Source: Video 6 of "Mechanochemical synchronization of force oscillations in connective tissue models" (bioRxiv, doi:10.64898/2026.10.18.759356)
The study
The authors grow fibroblasts in 3D collagen, either as spheroids embedded in a gel or as microtissues held between flexible pillars, and measure the forces the cells collectively exert over about a day. They also test how drugs, gene loss and different matrices affect these forces.

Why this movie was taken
It shows the pillar assay, a second system besides the spheroids. About 4000 primary human breast cancer-associated fibroblasts (luminal B tumour), untreated, were mixed into 0.6 mg/ml collagen and seeded, on top of a cell-free collagen layer, in a well with two flexible PDMS pillars. Pillar deflection is the force readout. Single brightfield view, no fluorescent marker, focused at the top of the pillars (the two large round structures). One frame every 5 min; the printed clock (h:min:s) runs from 1:30:00 to 1 day, 0:50:00. What clock zero marks is not stated. Scale bar 200 µm.

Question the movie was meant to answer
How do the cell-collagen mixture and the two pillars change over about a day, and do the pillars move, when and in what way?

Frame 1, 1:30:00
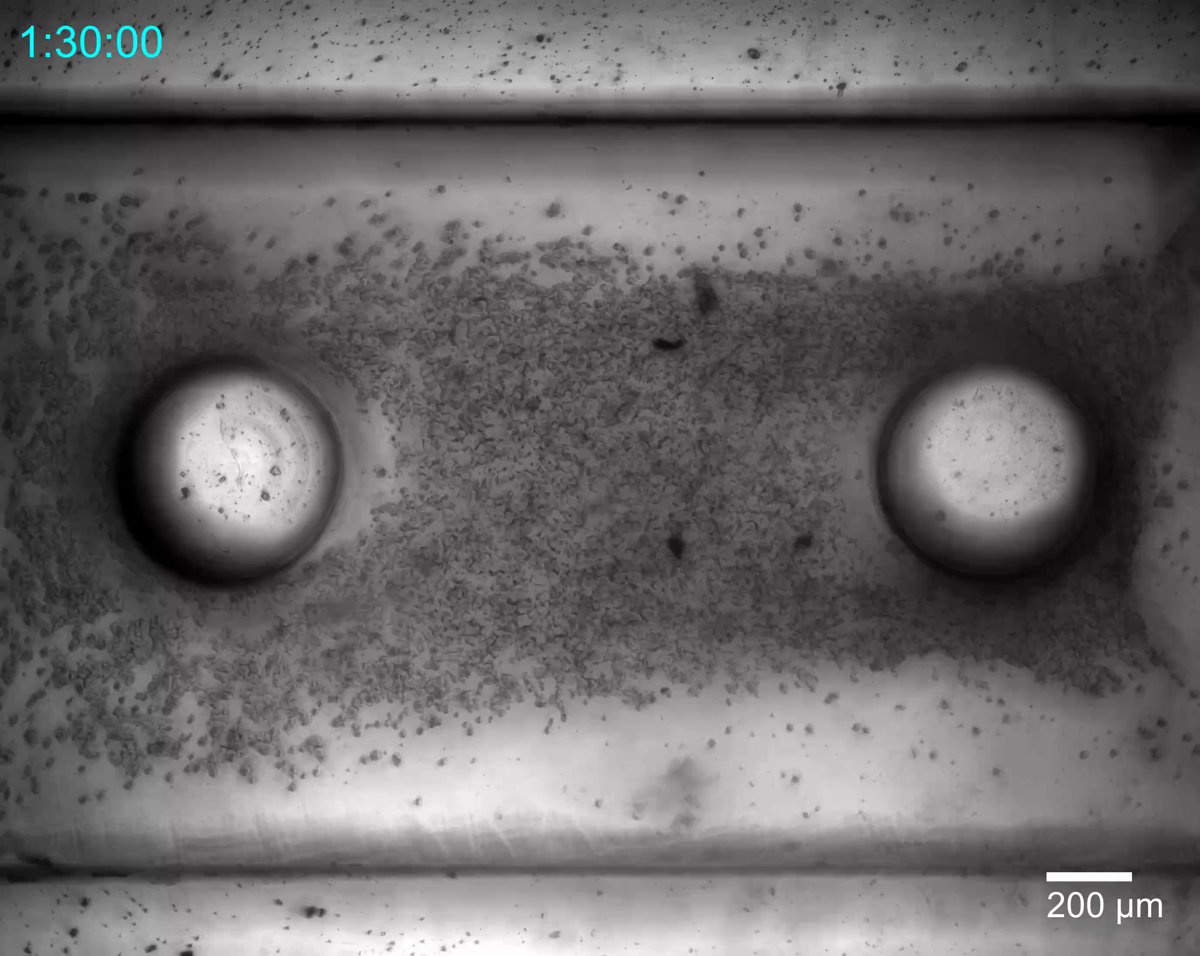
These cancer-associated fibroblasts sit in a soft collagen network anchored around two flexible PDMS pillars, which act as both attachment points and force gauges. In other collagen gels, fibroblasts grip fibrils through integrins, extend protrusions, and pull with actomyosin. Their small traction forces add up through the connected fibres, so the gel compacts and expels fluid. Here the pillars should resist that shortening, and their inward bending would report the net force. Because the cells are untreated, the movie tests how their own contractility builds up over a day.

At 1:30 the fibroblasts have not yet formed a compact tissue. They lie as thousands of separate small bodies in a broad, ragged sheet that fills the space between the pillars and surrounds both of them. Stragglers are scattered beyond its edges, and a cell-poor gap remains beside the inner face of one pillar. Many cells in the centre look short, curved or slightly elongated, so some have probably begun to spread, while many at the margins are still rounded. The pillars stand about 1.7 to 1.8 mm apart, centre to centre. A single frame cannot show whether they are already bent, so this spacing is the baseline for later displacement.

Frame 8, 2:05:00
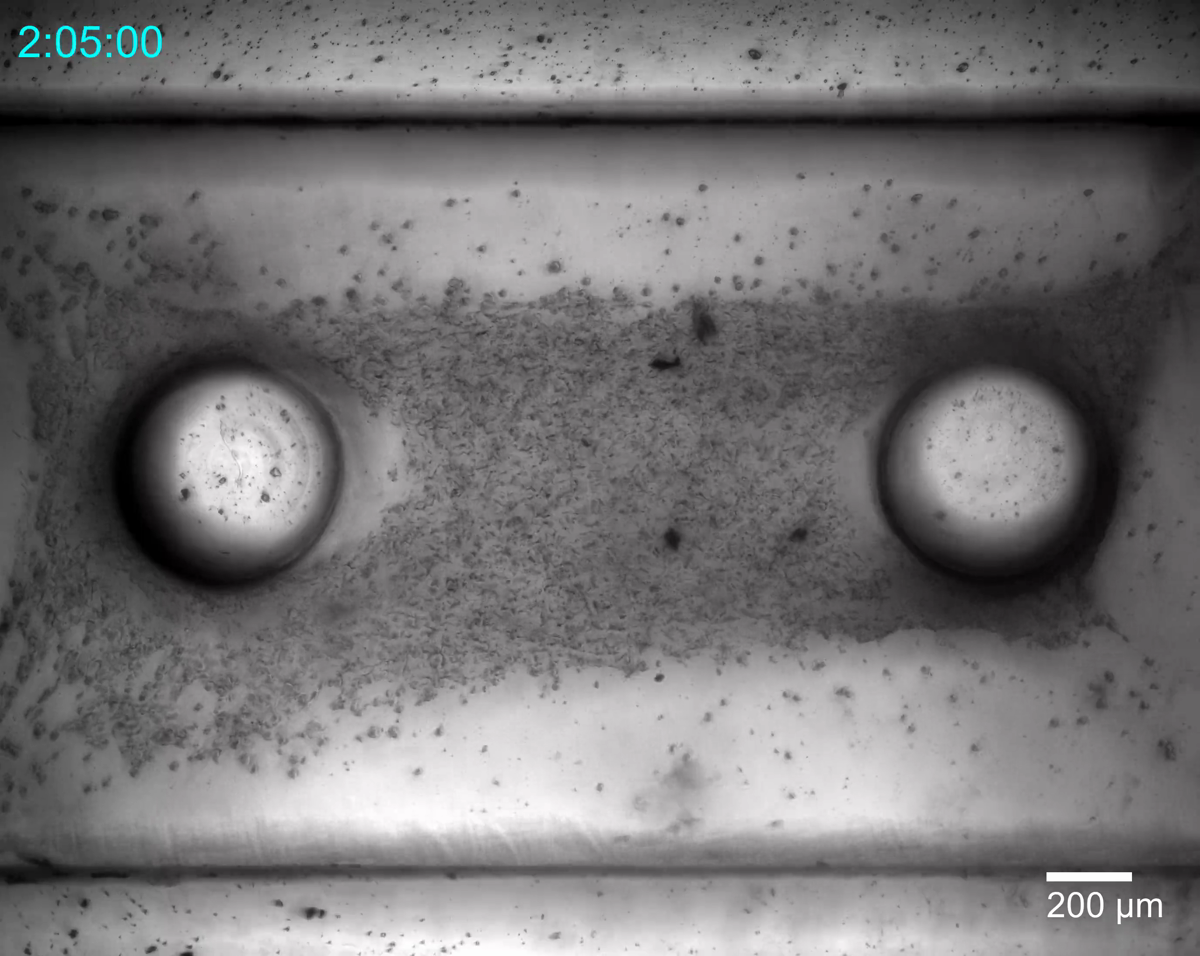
The fibroblasts have begun to pull the collagen together into a tissue. Both long edges of the sheet move inward, slowly at first and faster after about 1:50, narrowing the mid-span by roughly 10 to 20%. The ends also retract toward the outer sides of the pillars. Dark debris lodged in the sheet is carried inward with the cells, so the gel itself is compacting, rather than cells simply migrating through it. Scattered cells beyond the edges mostly stay put, so they are probably not coupled to this network.

Many fibroblasts now look thinner and longer, and those along the margins increasingly lie parallel to the pillar axis. This fits cells spreading, gripping fibrils and contracting: the sides are free to shrink, while the pillars resist shortening and probably hold tension along the axis. Cell-poor gaps at both inner pillar faces widen slightly.

The pillar tops show no clear displacement. Early traction may mainly be taking up slack in this soft gel, with any bending too small to resolve.

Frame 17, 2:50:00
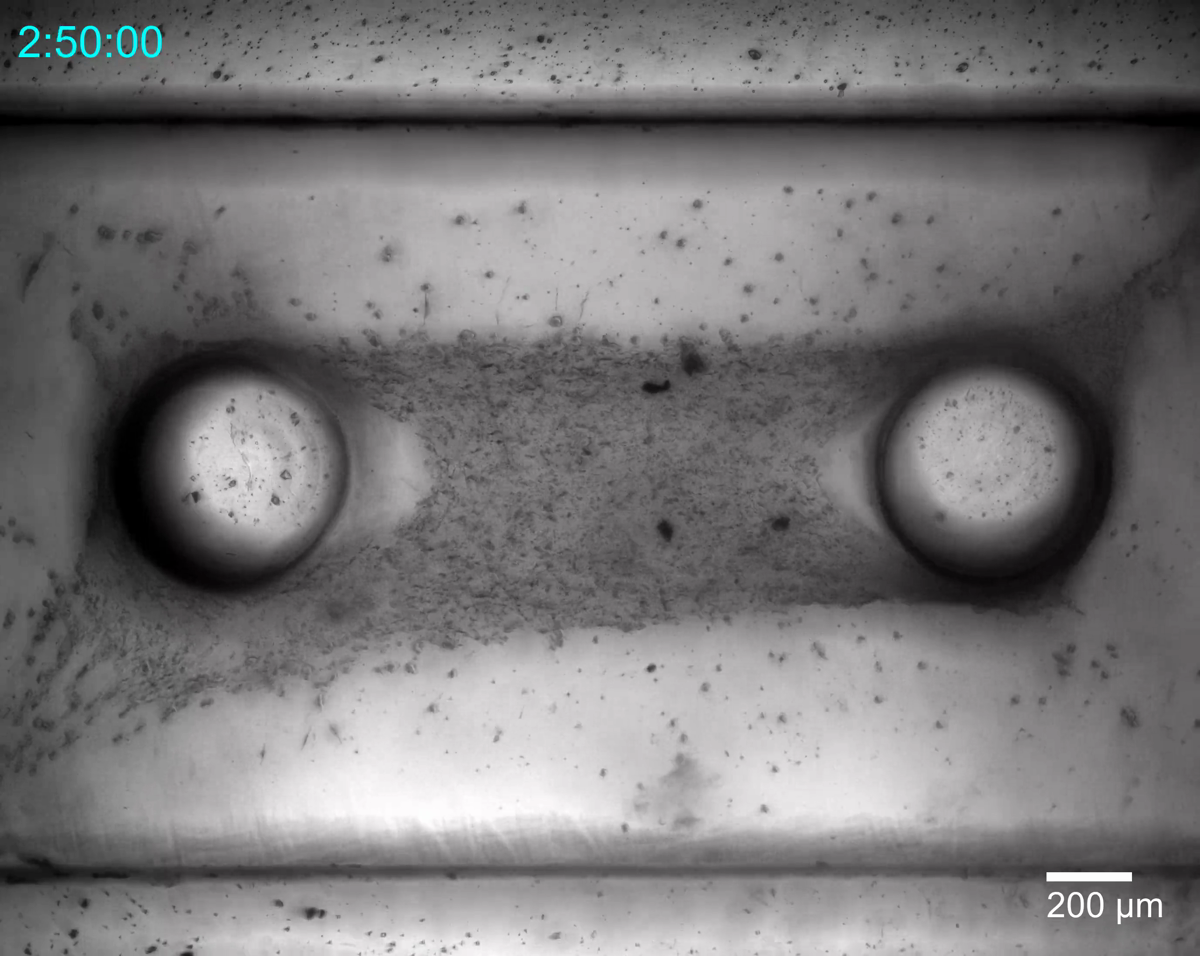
The fibroblasts' combined pull now bends both pillars. From about 2:10 the marks on one pillar's top shift roughly 24 µm toward its partner, and the other pillar moves about 19 µm the opposite way. This is the first clear sign that tension is transmitted along the whole tissue.

The band narrows by about another fifth at mid-span, mostly before 2:30 and then more slowly. The gel has probably given up much of its slack, so further actomyosin pulling increasingly loads the pillars. Embedded debris converges from both sides, and the cell-poor gaps at both inner pillar faces widen, so the tissue is also shortening along its axis. Marginal cells form denser axial bundles, probably along the most tensed fibres. At the left pillar, a flap of elongated cells still splays toward the well wall, and that pillar's top also shifts about 7 µm toward the flap, so the flap probably adds a sideways pull of its own.

Thin processes now extend from some outlying cells, roughly perpendicular to the margin. They may follow fibres stretched by the tissue, so some outliers may be coupled after all.

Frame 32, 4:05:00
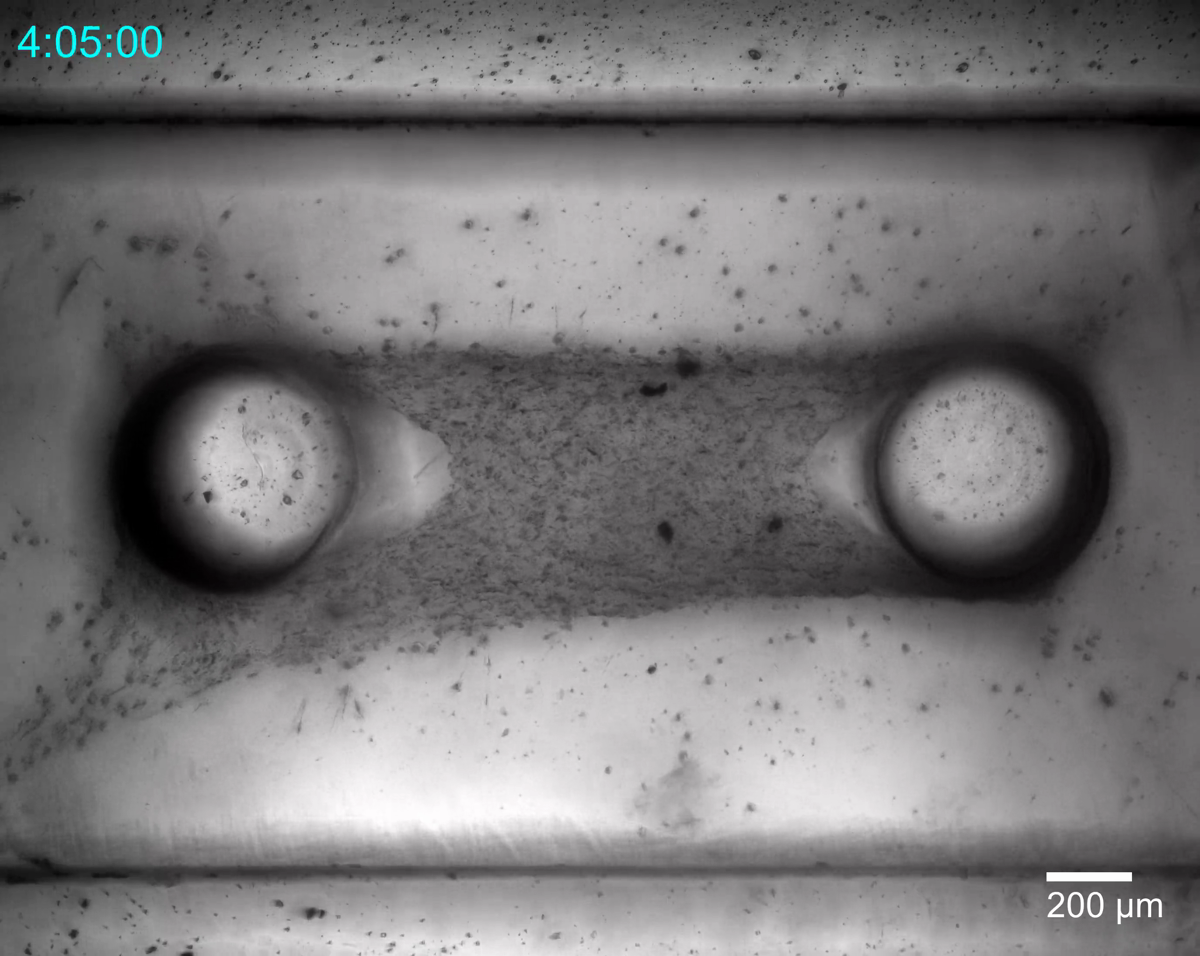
The fibroblasts are now putting more of their pull into the pillars than into narrowing the tissue. The band loses only about 7% of its mid-span width, yet the left pillar's top moves another 28 µm inward and its partner's about 20 µm, both fastest at the start of the interval. The outer rims barely shift, so the pillars are bending rather than sliding. Bending requires rising tension, which probably reflects more spreading cells engaging actomyosin against a gel with less slack.

A wall attachment fails on the way. The strand and flap of cells running from the right pillar toward the well corner give way between 2:55 and 3:00: the cells recoil together toward the pillar by tens of micrometres, and the pillar's top steps about 4 µm inward and 2 µm away from that corner. This attachment was probably holding the pillar back slightly. The larger flap beside the left pillar holds, but thins and draws in.

The left gap's tip retreats by about 50 µm, well ahead of its pillar's top, so the tissue itself still shortens there; at the right pillar the tissue margin and pillar top move about equally.

Many outlying cells beyond the upper edge and both ends drift toward the tissue, some by 50 µm or more. This revises the early view that most were uncoupled: the surrounding collagen is probably being dragged too, though many cells beyond the lower edge hardly move.

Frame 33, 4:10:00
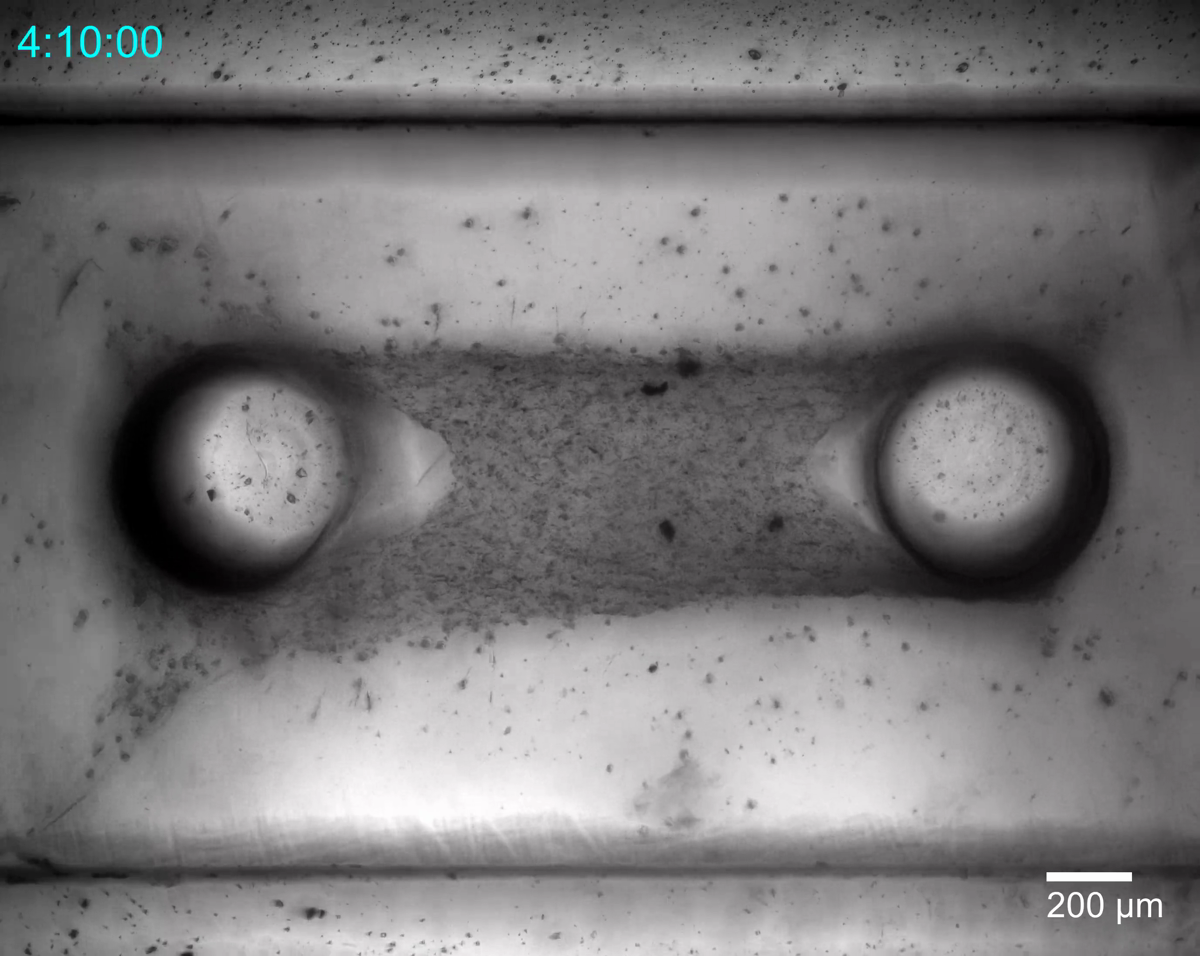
The fibroblast-collagen tissue has just lost most of its side attachment to the well wall. The flap beside the left pillar, which had been thinning slowly, gives way within five minutes. Its cells recoil together, many by 100 µm or more, into a clump below the pillar, leaving a taut strand to the well corner as the remaining tether. Nearby outliers move about 30 to 60 µm the same way, including elongated cells below the lower edge, so they share a continuous, stretched collagen network. This is too fast and coordinated for migration; collagen probably tore or detached under stored tension.

The left pillar's top jumps roughly 10 µm, mainly toward its partner and slightly away from the flap. The right pillar and mid-span barely change. The flap was therefore probably holding the left pillar back, so this step likely reflects lost opposition rather than stronger cell contraction. Left-pillar deflection until now probably understated the band's pull.

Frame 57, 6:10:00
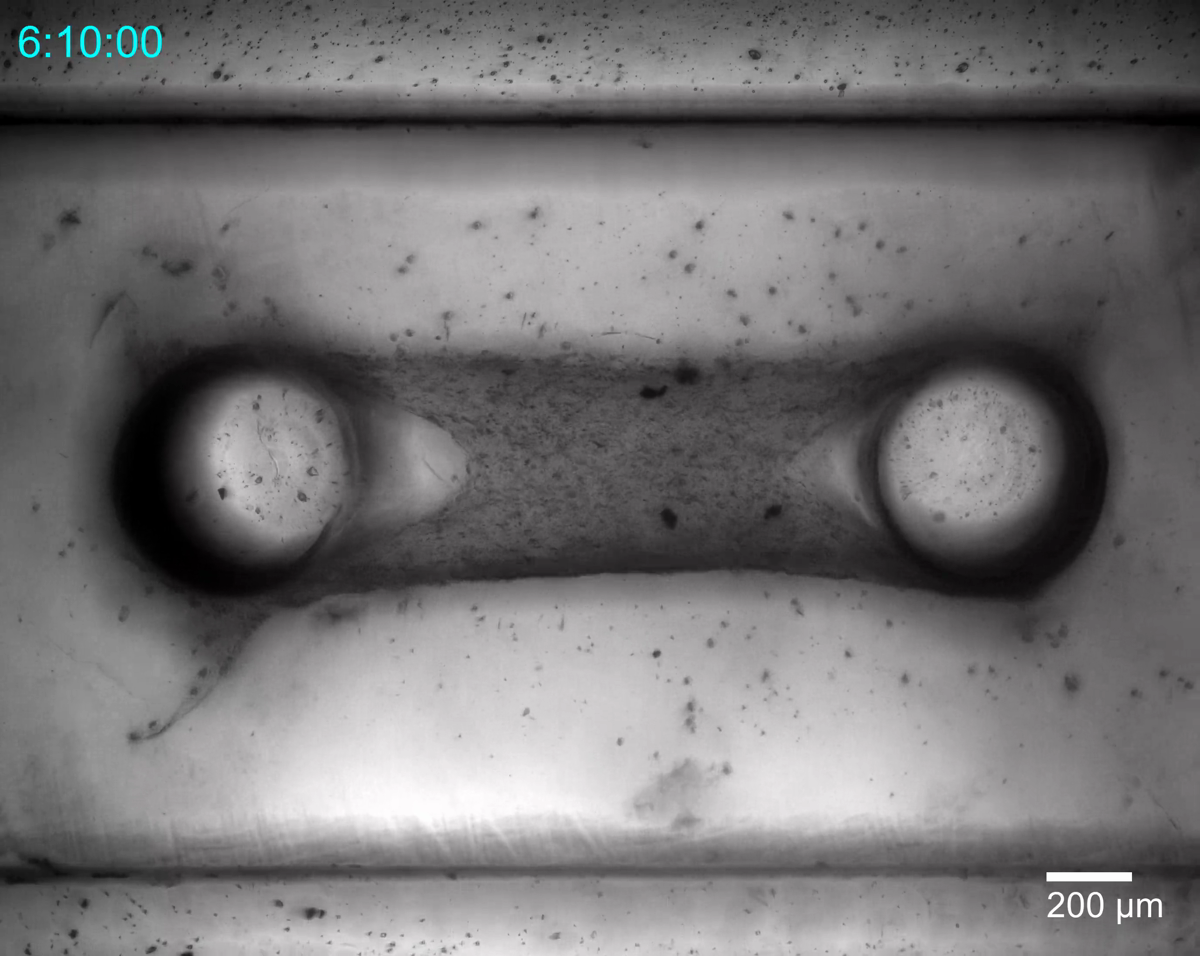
The fibroblast-collagen band now resumes compacting while its pull keeps bending the pillars. Mid-span width falls by about 15%, mostly because the lower edge draws up. The splayed edge near the left pillar is gradually absorbed, leaving a smooth, concave margin with a dense rim. That arc fits a balance between axial tension along the edge and inward contraction. With the wall flap gone, little probably remains to hold this side out.

The left pillar's top moves steadily inward another 26 µm or so, more slowly per hour than before the rupture, and its partner about 18 µm. The left gap's tip retreats by 35 to 45 µm, more than its pillar follows, so the tissue itself is still shortening; the tissue edge at the right gap hardly moves.

The last strand to the well corner lets go by 4:15. Its tip snaps back by about 145 µm within five minutes, then retracts slowly by a further 150 µm or so. The quick recoil shows that it was under tension, and the slow phase suggests that surrounding collagen still drags on it. The left pillar's top hardly responds, so this thin tether carried little of the load. Outlying cells beyond the left end and below the band also move inward, many by about 90 to 100 µm, evidence of long-range pulling through the matrix.

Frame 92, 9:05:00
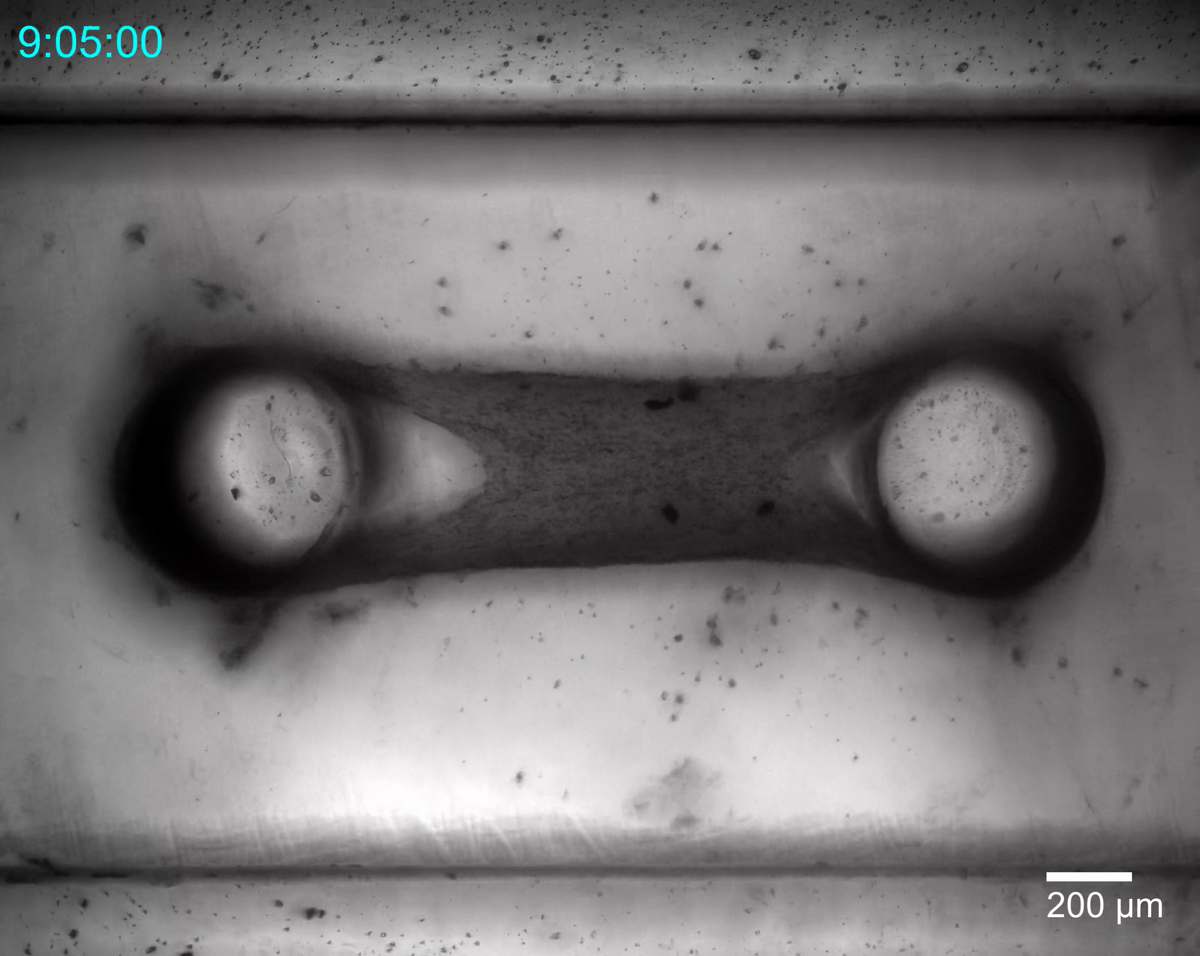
The tissue keeps compacting under the fibroblasts' pull, and its tension still rises. Mid-span width falls by about another 13%. Now the upper edge leads, drawing in mostly between 6:40 and 7:40 and smoothing into a taut rim. The band darkens and its cells look longer and more axially aligned, as expected when cells and collagen are packed along the line of tension.

The left pillar's top moves another 31 µm or so inward, at a slightly lower hourly rate than before, and its partner about 21 µm. The left gap narrows to a sharper point, and its tip retreats by about 40 µm, carrying the neighbouring tissue with it. The tip outruns the pillar by only about 10 µm, so the tissue between the pillars is still shortening, but less than before. At the right pillar the tissue edge hardly moves while the pillar bends toward it, and the gap there shrinks and dims.

The torn strand shortens by over 250 µm. Outlying cells on both sides of the band keep moving toward it, typically by about 80 µm and some below by more than 150 µm. Their shared direction suggests that the surrounding collagen is loosening from its attachments and being reeled in.

